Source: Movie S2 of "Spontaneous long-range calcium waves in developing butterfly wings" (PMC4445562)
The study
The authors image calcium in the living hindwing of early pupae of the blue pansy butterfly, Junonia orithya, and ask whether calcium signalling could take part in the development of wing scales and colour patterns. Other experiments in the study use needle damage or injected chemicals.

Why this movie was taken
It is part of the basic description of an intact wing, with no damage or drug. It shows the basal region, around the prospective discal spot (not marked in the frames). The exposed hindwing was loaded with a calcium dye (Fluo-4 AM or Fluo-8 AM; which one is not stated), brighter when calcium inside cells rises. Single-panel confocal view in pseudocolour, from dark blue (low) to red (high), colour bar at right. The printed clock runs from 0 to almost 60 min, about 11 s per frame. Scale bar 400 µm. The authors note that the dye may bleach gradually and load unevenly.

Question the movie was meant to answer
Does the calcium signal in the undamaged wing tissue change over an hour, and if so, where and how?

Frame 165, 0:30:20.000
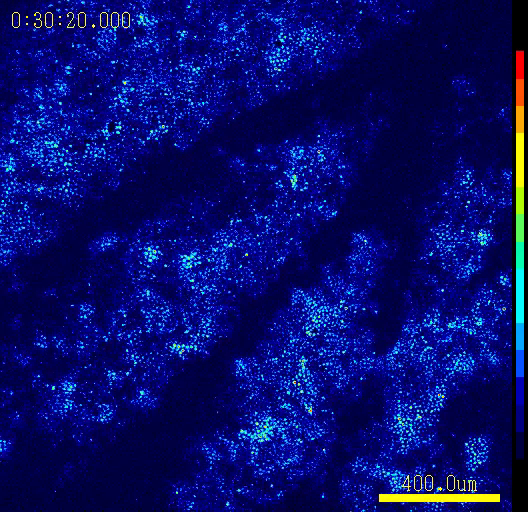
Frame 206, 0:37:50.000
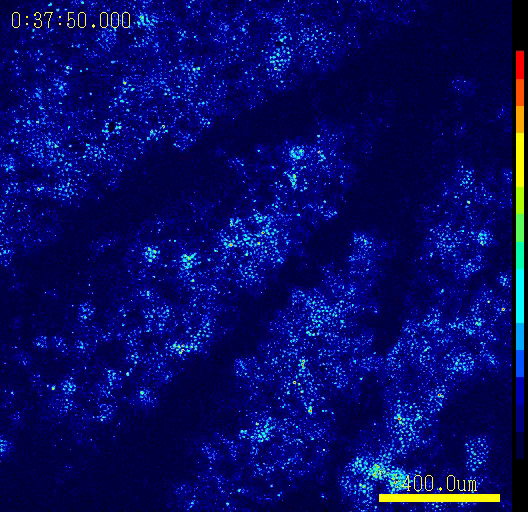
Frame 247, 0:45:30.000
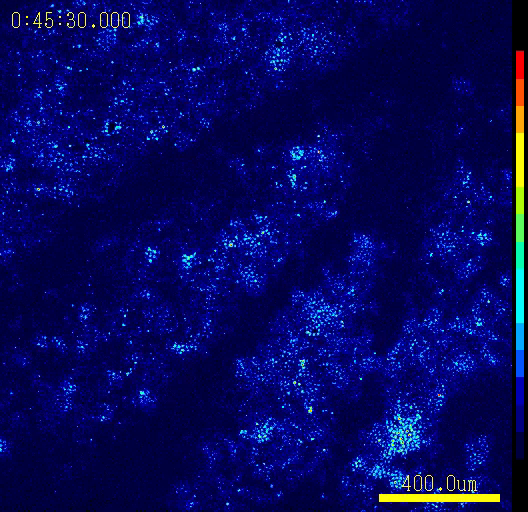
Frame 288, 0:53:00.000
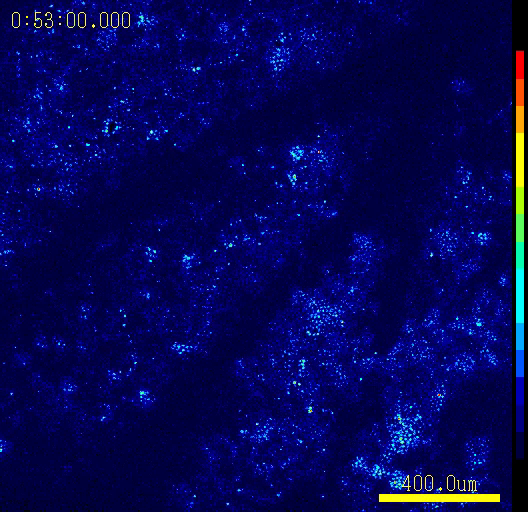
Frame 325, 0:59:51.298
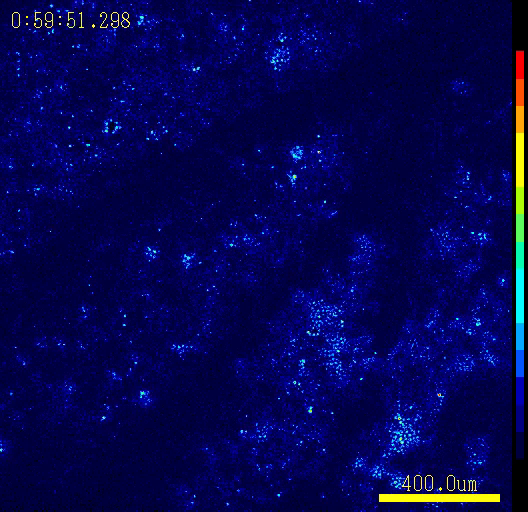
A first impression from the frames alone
Candidate local pacemaker with a 5–6 minute beat. Seen: waves near 41:45, 47:20 and 53:00 begin in one neighbourhood roughly 100 µm across, and the central cluster peaks every 5–6 minutes from about 25:50 to 54:10. Earlier waves in this compartment started elsewhere, so the rhythm seems to settle during the hour. Inference: some cells refill stores or reach threshold first. Repeated input from outside the imaged plane is an alternative. The brightening after 58:30 is weak, so the rhythm may be unstable.

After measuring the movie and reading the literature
One wing patch starts four successive calcium waves
In one recording of an undamaged butterfly pupal wing, a patch about 50 µm across that earlier fired when waves came from elsewhere became the starting point of four successive calcium waves, 4 to 5.6 minutes apart; why is untested.

Whether this patch is a true pacemaker is untested: no ablation, longer record or second focal plane exists. What is seen is narrower and solid.

Calcium waves cross the intact pupal wing all hour. In the middle compartment the core peaks every 5.4-6.1 min from about 19 to 54 min, with autocorrelation harmonics absent earlier. Waves at 41.4, 46.9, 52.5 and 56.7 min, 4 of 4 through the patch after 41 min, begin within about 50 µm of one point. The last, which the first reader distrusted, is weak and early (after 4.2 min) but starts at the same place. Drift, repeated frames and bleaching do not explain this.

The onset maps pass the refutation test the reader set: random origins in this compartment rarely cluster so tightly (p = 0.0018 for three, 0.00005 for four). The site was chosen after looking, and hub counts over the whole field are at chance, so the weight rests on the four starts being consecutive.

The rhythm did not begin here. The patch already fired at 29.6 and 35.8 min in waves that started elsewhere. What changed is where waves start. A site that recovers sooner than its neighbours would do this: after a near tie at 35.7 min, it fired first next time, and its intervals fell from 7.4 and 6.2 min to about 5.5. That is inference from one changeover. Against it, intervals of 5.3 and 3.9 min occurred at other points before the changeover, another focus fired first at 46.4 min, and a third appeared at 57.3 min. In-plane re-entry is unlikely for 3 of 4 starts, since tissue within 200 µm was silent for about 1.7 min beforehand; the 46.9 min start had only one quiet minute. Input from another layer remains open. A wing-wide driver is not supported, though the lower compartment is borderline.

No clear fixed initiator was found in 0 of 3 other movies tested: S1 has only a diffuse recurrent patch, and the S3 hubs are entering or rotating fronts.

The source paper reports 5-10 min intervals and waves from near the discal spot, but says many origins could not be identified. In fly wing discs, repeated starts in the same sub-region are already published (PMC5317010), and initiator cells have been modelled (PMC8601605). This is a new case of a known kind; a follower that became the leader is the single-instance part I did not find in print.

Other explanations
1. Similar excitable cells with a refractory period, the leader drifting at random, perhaps with a general speeding-up of the tissue (about 27%). For: origins differ at 17, 28 and 35.7 min; other foci at 46.4 and 57.3 min; short intervals before the handover; whole-field hub count at chance. Against: four consecutive starts at one place (p 0.00005-0.002, post hoc). A tissue-wide speed-up was not tested. 
2. In-plane re-entry or arrival from a neighbour (about 5%). Against: no activity within 200 µm for about 1.7 min before 3 of 4 starts. Open for 46.9 min, although the two fronts look separate. S3 shows that the method can expose rotating or entering fronts. 
3. Input from another cell layer, hemolymph or a global driver (about 12%). Out-of-plane input is untestable in one focal plane. Correlations of the other compartments with the middle one (0.36, 0.54, 0.34) do not exceed or barely miss the shifted null 95% (0.48, 0.55, 0.52); the lower compartment is borderline, so a weak link is not excluded. 
4. Artefact (about 1%). Against: checks.

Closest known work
Nearest: PMC5317010 (opened, passages), Drosophila wing discs ex situ with fly extract. A new wave starts 'in the sub-region where the previous wave had set in'; waves in one disc often start near the same location, which varies between discs; 5-8 waves per hour. Same: recurrent local origin with a period of many minutes. Left as new: the same in an intact butterfly pupal wing, and one instance of a site that first followed and later led. 
PMC8601605 (opened, passages): model and experiment with initiator cells (high PLC) among standby cells. No change of leader in the passages read. 
PMC11856899 (opened, passages): same butterfly after wounding, 5-7 min oscillations, probably spreading from the wound centre. 
PMC7314552 (abstract only): faster regions act as pacemakers of mitotic waves. 
PMC4980486 (abstract only): slow waves in stressed fly discs.

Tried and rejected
The first origin detector missed known starts and so failed its positive control; it was rebuilt and then found all four. The first autocorrelation map was dominated by slow trend (1.8-1.9 min edge value) and was discarded. Whole-field hub counting came out at chance. S3 and S1 hubs were rejected after viewing onset frames. A wing-wide driver was not supported, with one borderline compartment. The claim that the site itself shortened the compartment's period was withdrawn, since equally short intervals occur earlier elsewhere. Times assume even frame spacing; dropped 10 s frames give errors of about 10 s.

